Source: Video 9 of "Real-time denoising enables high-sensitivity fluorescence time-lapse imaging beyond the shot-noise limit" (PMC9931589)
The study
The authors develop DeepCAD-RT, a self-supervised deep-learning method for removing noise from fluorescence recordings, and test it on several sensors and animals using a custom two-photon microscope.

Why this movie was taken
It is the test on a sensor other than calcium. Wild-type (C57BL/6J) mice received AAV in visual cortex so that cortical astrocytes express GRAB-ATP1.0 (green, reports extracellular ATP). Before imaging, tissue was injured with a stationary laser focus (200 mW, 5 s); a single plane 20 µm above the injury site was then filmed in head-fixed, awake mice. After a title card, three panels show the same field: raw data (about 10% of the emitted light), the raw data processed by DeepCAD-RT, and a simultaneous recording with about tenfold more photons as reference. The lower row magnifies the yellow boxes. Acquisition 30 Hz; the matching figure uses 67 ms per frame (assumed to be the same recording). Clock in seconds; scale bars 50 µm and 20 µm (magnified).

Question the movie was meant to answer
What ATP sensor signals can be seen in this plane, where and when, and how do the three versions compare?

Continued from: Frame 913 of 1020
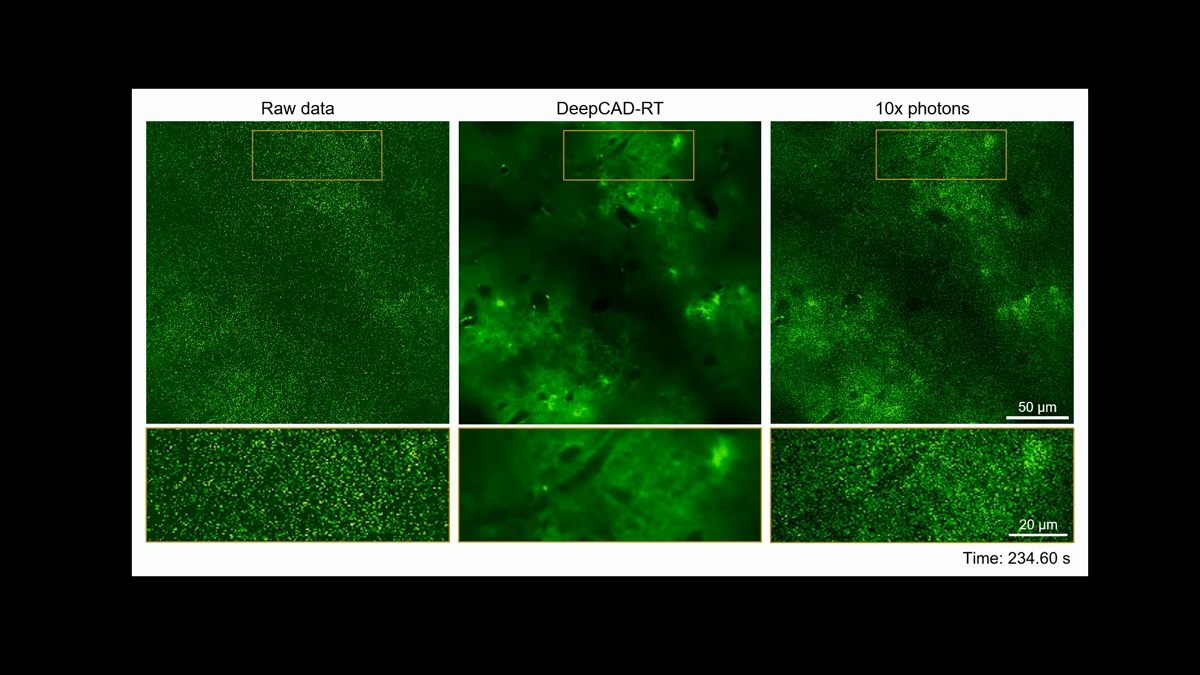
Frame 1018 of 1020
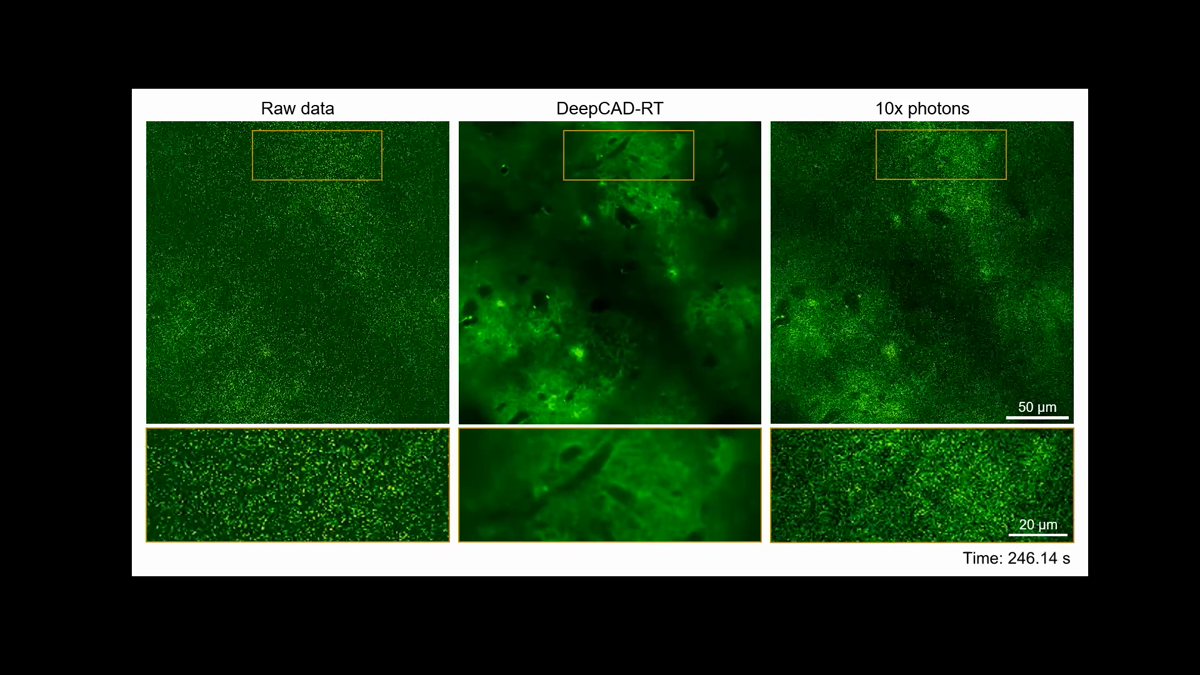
Extracellular ATP is cleared at the two recently active sites while small releases start elsewhere, so local release continues to the end of the clip. The patch beside the dark band loses its bright core by about 238.5 s, leaving faint mesh, and the first site fades to a diffuse remnant by 242 s without another puff.

About 105 µm from that patch, at the margin of a domain of fine astrocyte processes, sensor is barely brighter at 242.27 s. It is a compact spot about 10 µm wide by 244.40 s and brighter by 246.14 s, in the reference and as raw grain. The same place glowed dimly from about 198 to 213 s, so this is probably a stronger repeat. A smaller spot by 246.14 s, about 60 µm from the probable capillary, lies within about 5 µm of the second site, which fired at 155 and 171.5 s. It is therefore probably a third release there. The small source that appeared near 232 s stays lit.

None of these is reached by a front. Across the clip, scattered, often repeating local releases explain the signals better than a wave from the wound, though without an uninjured control, injury cannot be shown to cause them.

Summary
Astrocytes carrying GRAB-ATP1.0 sample the fluid around neighbouring cells and vessels, brightening where ATP or ADP reaches their membranes. From 147.3 to about 151 s, the uneven sensor pattern stayed stable. A round patch then appeared and widened from about 12 to 20 µm within half a second, as expected for a sudden, near-point release followed by diffusion. The same site brightened again at 158 s and from 180.6 s, stayed bright for about 40 s, was topped up by 220.5 s, and faded by 242 s.

Other sites acted separately. A second site fired at 155 and 171.5 s and probably again at 246 s; the field's edge flashed at 159 s and lit for longer at 175 s; single bursts came across the probable capillary (167 s) and beside the dark band (192 and 225 s, perhaps one source). Large patches usually stopped spreading at about 10 to 30 µm. Signals halved in anything from about one second to tens of seconds, probably through dilution, enzymatic breakdown and unbinding, and how long release lasted. Some broke into branched mesh, probably fine astrocyte processes. No front linked sites.

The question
The movie answers this partly. It clearly shows scattered, local, often repeating ATP signals rather than a visible wave (frames 295, 448 and 1018 against the quiet frame 136). By contrast, electrical stimulation of mouse cortex sent ATP outward as a concentric wave in other work (PMC7398694). In raw data, the larger events are only grain clusters. DeepCAD-RT shows their outlines, small spots and sensor-free gaps, and the high-photon reference confirms the events in place and approximate time, including many of the small, brief ones. Less certain are faint early onsets and fine branches clear only after denoising, since the reference is noisy too and neighbouring frames may contribute. The releasing cell, the role of injury and the first 147 s remain unknown. The same paper's 3D recording after laser injury also shows patches coming and going away from a bright core that stays lit, but it is not an uninjured control.

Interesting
1. Several sites fired repeatedly, and the edge site gave first a flash of about a second and later a release lasting over 10 s. A persistent source, such as one damaged cell or a microglial contact, could do this. I am confident of the repeats, unsure of the source. Co-label microglia, neurons and astrocyte calcium; compare uninjured mice, and use an ATP-insensitive sensor as control.

2. Patches widened quickly, then stalled, while their lifetimes differed greatly. Nucleotide breakdown may limit spread, with release duration setting lifetime. I am fairly sure of the pattern, less of the cause, because sensor saturation and display clipping can mimic stalling. Inhibit ectonucleotidases and fit unclipped profiles to diffusion models.

3. At about 180.6 s, three places began to brighten within a few tenths of a second, two of them over 200 µm apart, too fast for ATP diffusion. A fourth, already climbing slowly, had jumped about half a second before. A shared trigger, such as arousal or neuromodulator release, is possible. But scattering 25 to 35 onsets at random over the clip gives three this close in roughly 5 to 35% of trials, depending on how tightly the timing is read, so chance remains plausible. Compare onset times with shuffled data over long recordings while tracking pupil and locomotion.

